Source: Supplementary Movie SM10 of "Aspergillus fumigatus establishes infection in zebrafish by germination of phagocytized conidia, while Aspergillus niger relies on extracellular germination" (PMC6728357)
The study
The authors inject conidia (spores) of Aspergillus niger or Aspergillus fumigatus into the hindbrain ventricle of living zebrafish embryos, about 28-30 h after fertilization, and compare the infections. They also test mutants lacking galactofuranose, a cell wall sugar.

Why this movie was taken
It is the wild-type A. niger recording in a set comparing wild-type and mutant fungi inside the host without phagocytes. The embryo received a pu.1 morpholino, which blocks development of macrophages and neutrophils. About 150 conidia were injected. Red is a fluorescent protein made by the fungus (called mCherry in the text, dsRed in the strain table); grey is bright field, showing the embryo. No host cells are stated to be labelled. Single panel, confocal time-lapse, 20x objective, anaesthetised embryo in agarose. The printed clock runs from 04:00 to 20:00 (hours after infection), 121 frames, so about 8 min per frame. No scale bar.

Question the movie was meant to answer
Do the injected conidia germinate in this embryo, and if so when, and how fast does any hyphal growth proceed?

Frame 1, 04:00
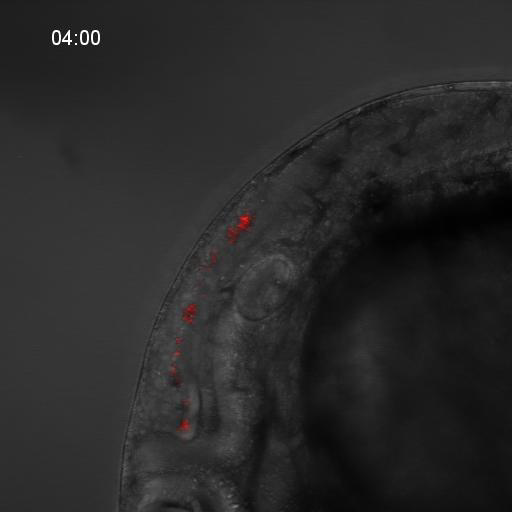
The system is a fungus confronting a vertebrate host stripped of its phagocytes. *A. niger* conidia lie in the hindbrain ventricle, the fluid-filled cavity beneath the thin dorsal roof of the embryo's brain. The ear vesicle marks the head in side view, with the opaque yolk beneath. The fungal signal runs as a broken line on the dorsal side of the ear vesicle, forward to the ventricle's rounded front end; the folds ahead of it are probably the cerebellum and the start of the midbrain. This is the layout expected for spores spread along the ventricle.

A conidium is a dormant, walled cell. In culture, water and nutrients wake it: it swells evenly, becomes polarized, and pushes out a germ tube that extends at its tip into a hypha. In an intact embryo, macrophages and neutrophils would normally engulf spores or attack hyphae. The pu.1 morpholino should remove both, so the movie asks whether the host environment itself permits germination, and how fast.

At 4 h, the fungus appears ungerminated: the fluorescent protein is confined to compact clumps and small dots, with no filaments. The clumps probably hold several spores each, and their unequal brightness may reflect spore number, focal depth or reporter level. Early swelling may have begun, but single spores are not resolved well enough to tell. The surrounding brain and ear look intact.

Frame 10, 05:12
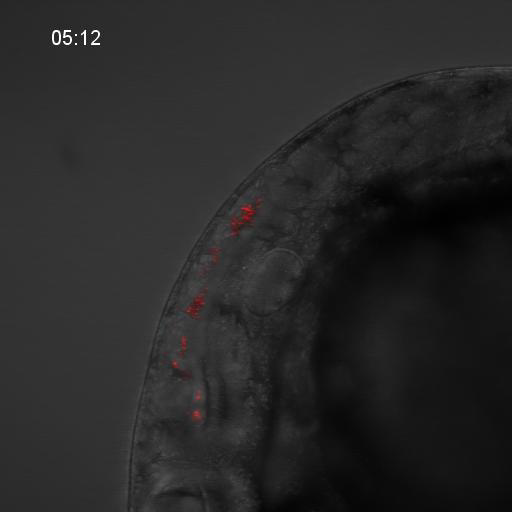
The conidia are probably swelling or just beginning to polarize, but no definite hypha has emerged by 05:12. The two largest groups, beside and behind the ear vesicle, have gone from compact to looser and more ragged, and the one beside the ear has lengthened along the ventricle. Swelling spores pushing apart, or the first short germ tubes, would produce this. Spores shifting in the ventricular fluid, or streaking from movement during the scan, could look similar, so I would not yet date germination here.

The groups keep their order along the ventricle while the head slowly shifts, apparently as the embryo grows or straightens, so most spores travel with the tissue. No group is visibly dispersed or removed, which fits the absence of phagocytes but does not prove it, as host cells are unlabelled.

The embryo seems to keep developing: dark, branched patches become clearer next to the ear and near the forward spores, probably melanophores spreading or gaining pigment.

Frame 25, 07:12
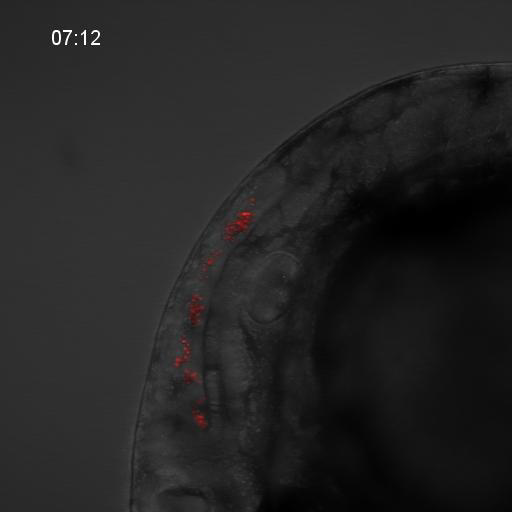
The conidia still have no visible germ tubes at 07:12 and are probably in the isotropic swelling phase, when a spore takes up water and enlarges before choosing a growth axis. The fungal protein now resolves into many separate rounded grains, clearest in the groups beside and ahead of the ear vesicle, and no filament persists or lengthens. The ragged edges at 05:12, which I had considered possible first germ tubes, are therefore better read as crowded spores blurred by movement. Swelling and renewed protein synthesis could make the grains more distinct, but so could better focus, and spore diameter cannot be measured reliably here.

The groups keep their order and show no obvious loss. A boundary just beneath them, probably the ventricle floor, sharpens gradually, and the spores stay dorsal to it, so nothing suggests tissue invasion. The ear stays intact and the dark pigment patches toward the trunk become more pronounced, suggesting that the host keeps developing.

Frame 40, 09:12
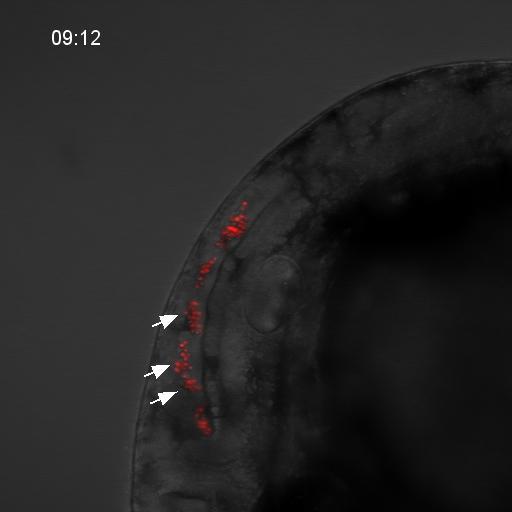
The conidia are probably finishing isotropic growth and building the protein needed to choose a growth axis, but I still see no filament by 09:12. The fungal fluorescence has strengthened gradually in nearly every group, and the grains look fuller and more closely packed, most clearly after about 08:30. This fits spores that are metabolically active and swelling. The ear vesicle's outline fades over the same period, however, so a shift in focal plane could contribute.

Arrows added by the authors from 08:32 mark three groups beside and ahead of the ear, perhaps where they judge germination to begin. Those groups are slightly longer and denser, but any germ tubes would be too short to tell from touching spores.

The spores stay above the presumed ventricle floor, with no obvious loss or invasion. Dark patches near that floor and the ear change shape and position, probably melanophores moving or spreading, though focus may add to this.

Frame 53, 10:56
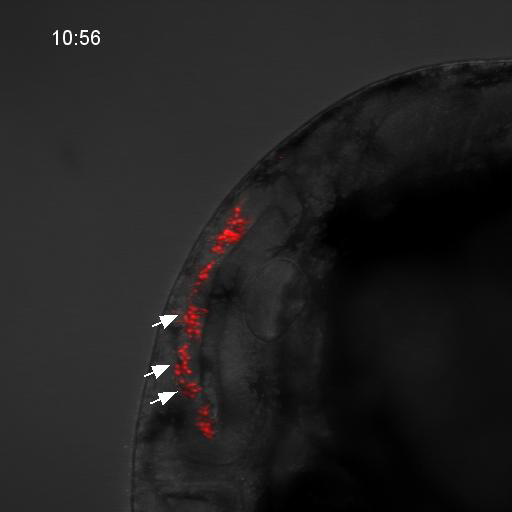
The conidia are moving from swelling into polarized growth, when secretion concentrates at one site on the wall and a germ tube emerges. In the group beside the ear, a thin projection appears on the ear-facing edge around 10:16, stays at the same site and becomes longer and brighter by 10:56. A spore blurred by movement during scanning would not keep one place and one direction for 40 minutes, so this is probably the first germ tube. Its true length and depth cannot be read, and most other grains are still rounded.

The fungal fluorescence doubles over the interval at a steady pace in all groups, and grains in the marked groups merge into thicker, partly elongated clusters. More reporter per cell, as the spores make new protein, would explain the brightening, though the ventricle floor blurs, so changing focus may contribute.

The groups keep their places, with no clear loss or invasion of the brain. A dark branched patch expands beside the intact ear vesicle, probably a melanophore spreading, which suggests the host is still alive.

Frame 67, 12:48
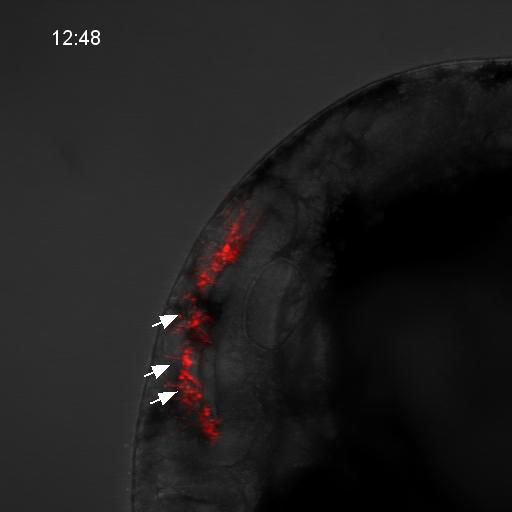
The conidia have now germinated: polarized growth has replaced swelling, and germ tubes are lengthening into young hyphae. The projection beside the ear persists and brightens, which supports reading it as a germ tube. In the marked group ahead of the ear, a thin strand extends toward the skin from about 11:04 and lengthens by nearly a fifth of the ear vesicle's length in the next hour. Behind the ear, strands emerge between about 11:44 and 12:08 and grow toward the trunk, reaching about a third of the ear vesicle's length by 12:48. Onset therefore spans roughly 10 to 12 h, differing between groups.

Each tube probably extends as vesicles deliver membrane and wall-building enzymes to its tip. Bright, rounded bodies remain at the strand bases, as expected if most reporter still lies in the spores. Growth is unsynchronized, since the most forward group remains mostly compact.

Some strands beside the ear appear to cross the ventricle's edge, but depth is unresolved, so invasion is unproven. The dark patch there enlarges and partly masks the fungus, probably a spreading melanophore. The ear stays intact.

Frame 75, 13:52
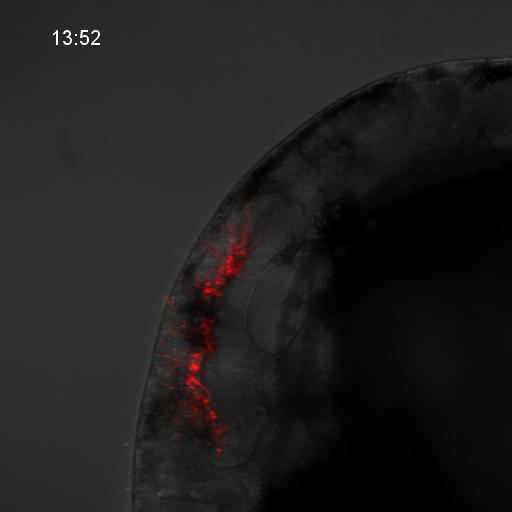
The young hyphae are now elongating in nearly every group, so the infection is shifting from germination to spread. Behind the ear, the strands lengthen and fan out toward the trunk; measured from their bright base, they now span roughly half to two-thirds of the ear vesicle's length. Beside and ahead of the ear, fine strands extend steadily toward the skin, and faint fungal signal reaches the skin outline from about 13:20. The forward group, still compact at 12:48, now bears short strands too, which supports unsynchronized germination.

Tip growth carries new cytoplasm, and reporter with it, away from the spores, which may explain why the bases look slightly dimmer while the filaments fill in. Pigment cells and changing focus could also dim them.

Hyphae nearing the skin may be crossing the ventricle's fluid to its thin roof or penetrating tissue; depth is unresolved. The ear remains intact, with no obvious tissue collapse.

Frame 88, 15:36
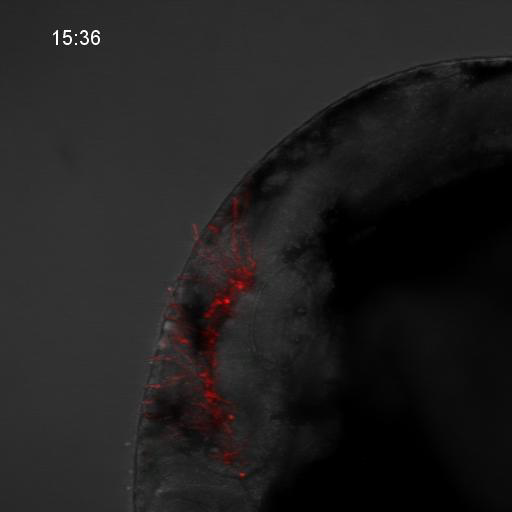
The hyphae have crossed the embryo's outer boundary, so the fungus is now breaching tissue rather than only filling the ventricle. Behind the ear, one strand reaches the skin by about 14:00; its tip begins to project around 14:30 and by 15:20 clearly lies beyond the outline, where there is only agarose. This largely settles the earlier doubt for that site: the hypha must have passed through roof and skin, probably by turgor-driven tip growth helped by secreted enzymes, or through the injection wound. Other strands reach the skin at several points beside and ahead of the ear.

The fan toward the trunk lengthens, its bright strands to roughly four-fifths of the ear vesicle's length and a fainter one slightly further, while the spore-rich bases keep dimming, as expected if cytoplasm follows the tips.

The host is beginning to change too. A rounded bulge lifts the skin beside the ear by about 14:16, near where hyphae arrive, and the outline there is scalloped by 15:36, suggesting epidermal cells being pushed up or rounding under damage. The ear outline dims but can still be traced, so the ear itself shows no clear damage.

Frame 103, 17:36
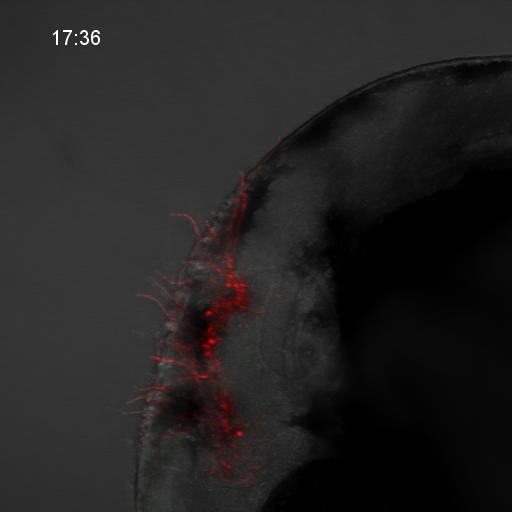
The hyphae are now leaving the embryo at many separate points, so the infection has become a broad breach of the skin. Around 16:00 only short tips project; by 17:36 several long, curved hyphae extend into the agarose from behind to ahead of the ear. So many exits make the injection wound unlikely as the only route, favouring active penetration. Behind the ear, a faint leading strand runs along the skin toward the trunk. It advances at about 0.3 ear lengths per hour until 16:40, then at about half that pace, and ends well over an ear length from its base.

The longest hyphae grow outward, but not all growth does. The forward group sends a spray of fine filaments deeper and forward, up to a curved tissue boundary, and a few short strands point toward the ear. Oxygen or softer tissue might favour the outward direction.

The skin turns from a smooth line into a row of rounded bulges, spreading behind the ear by 17:20, probably epidermal cells rounding up or detaching, while the skin farther along the trunk stays smooth. The ear outline stays traceable. The bright spore bodies remain and total fungal fluorescence rises, so the earlier dimming has not continued.

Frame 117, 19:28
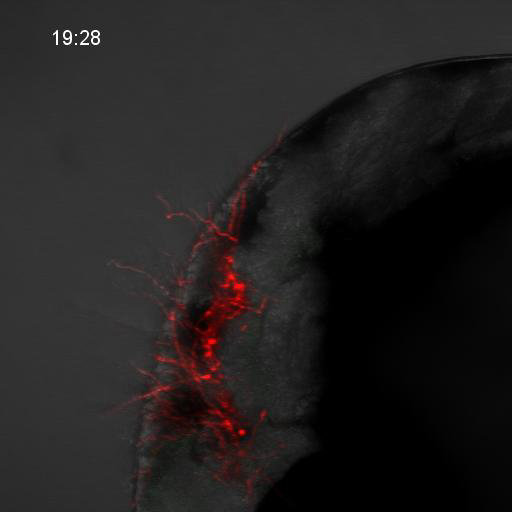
The fungus is thickening from separate hyphae into a crossing mycelium. Behind the ear, hyphae extend in the agarose, one by nearly half an ear length, while others cross beneath the scalloped skin. The curved hypha nearest the trunk behaves differently: its tip stops around 18:00 and rounds into a bright knob by 18:24, and from about 18:40 a thinner filament grows on from that knob at an angle. This could be a paused tip that resumes or branches, or a hypha bending through the focal plane. The strand along the trunk skin advances little, so tips are elongating unevenly.

Growth also continues on the brain and ear side. A short hypha appears ahead of the ear, near the forward group, by 18:08, abruptly enough that it may have come into focus; others become longer toward the ear by 18:48, and the forward filaments advance slightly. This further weakens my idea of an outward preference; tips may be entering brain tissue, though depth is unresolved. Without phagocytes, the host shows no visible containment of either front.

The reporter roughly doubles in spore bodies and hyphae, probably from more fungal cytoplasm, with focus contributing. The ear outline fades from 18:32 while a tissue boundary ahead of it sharpens, so a shifted focal plane is likelier than ear destruction, although clouding of dying tissue remains possible.

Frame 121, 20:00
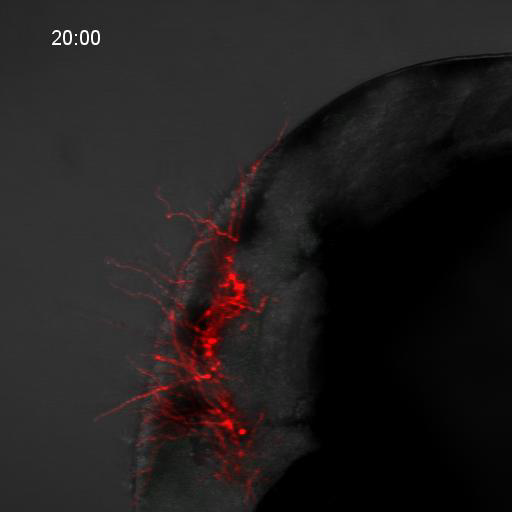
The mycelium is still extending at 20:00, mostly through tips already outside the embryo, and its fluorescence climbs by about a third in half an hour. The long hypha ahead of the ear lengthens slightly and its outer part brightens, probably as cytoplasm carrying reporter fills it. The brightening outpaces tip advance, so the fungus is probably adding reporter within existing hyphae and spore bodies, though focus may add to this. The leading strand toward the trunk, which had followed the skin, now angles farther into the agarose. Other exposed tips barely advance, so growth remains uneven. A second curved hypha becomes clear beside a long one by 19:44, too abruptly to be growth alone; a small focus shift probably revealed it.

The short hyphae on the brain and ear side show no clear advance. Their earlier lengthening therefore remains weak evidence of brain invasion; tips may have slowed or left the focal plane.

The skin stays scalloped over the fungal mass but smooth farther along the trunk, suggesting local damage. Without phagocytes, conidia germinated from about 10 to 12 h, hyphae began to project through the skin around 14:30, and a branching or crossing mycelium persists at 20 h without visible containment. Whether the host is still alive cannot be judged.

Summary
*A. niger* conidia germinate and spread through the head of an embryo treated to block phagocyte development. From 04:00 to about 09:12 the spores stay as rounded grains along the hindbrain ventricle, and their gradual brightening fits swelling and renewed protein synthesis. Polarized growth then takes over: a persistent projection beside the ear appears around 10:16, a strand ahead of the ear lengthens from 11:04, and strands behind the ear follow by 12:08. Germination is not synchronous, since the most forward group is still compact at 12:48 but bears strands by 13:52. Tip growth carries a hypha to the skin behind the ear by 14:00 and through it from about 14:30, with many exits by 17:36, and the skin over them becomes scalloped. By 20:00 branching or crossing hyphae form a mycelium inside and outside the embryo. Filaments ahead of the forward group and short hyphae on the ear side suggest inward growth too, but depth is unresolved. Nothing visibly contains the fungus, as expected without phagocytes, although their absence is not shown here.

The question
The movie answers clearly that the conidia germinate, and partly how fast. The 09:12 frame shows only grains, a probable germ tube persists from 10:16, and strands lengthen unmistakably between 11:04 and 12:08, so onset is roughly 10–12 h. Single spores are not resolved, so neither the earliest germ tube nor the germinating fraction can be given. An early germ tube ahead of the ear advanced by nearly 0.2 ear-vesicle lengths per hour (11:04 to 12:08). Later hyphae were faster at their best, about 0.3 per hour for the strand along the trunk skin (15:20 to 16:40), which then slowed. Without a scale bar, in projection, and with the ear's outline changing size as the head shifts, these are not true hyphal speeds. One embryo cannot show what phagocytes would change.

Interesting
1. The longest hyphae grow outward through the skin (17:36, 20:00), perhaps following oxygen or the thin ventricle roof. In lung-cell culture *A. niger* hyphae also grow away from the epithelium, whereas *A. fumigatus* grows along it [PMC6044037], yet in the study's *A. fumigatus* recording tips also emerge through the skin by 20:00. I am fairly sure of the bias in this view, but not of its cause; hyphae deeper in the brain could be hidden. Three-dimensional imaging with labelled brain and skin membranes, at different oxygen levels, would test it.

2. The skin rounds into bulges over the fungus from about 14:16 but stays smooth along the trunk, suggesting local epithelial damage or shedding. In the companion phagocyte-depleted embryo with the ΔugmA mutant, whose fungus stays in compact clumps, the skin shows no scalloping up to 20:00, though part of it blurs. Imaging alone is therefore an unlikely cause. An epidermal membrane reporter with a cell-death dye would distinguish damage from mechanical lifting.

3. Dark patches enlarge beside the fungal mass from 10:56 and adjoin it at 17:36 and 20:00. They are probably melanophores, and normal pigmentation is the simplest explanation: similar patches build up in the ΔugmA embryo, where few hyphae form, and in the *A. fumigatus* embryo. Hyphal growth is therefore not needed, but all these embryos contain fungus, so a link to infection stays a weak guess. Comparing labelled melanophores in infected and mock-injected embryos would test it.

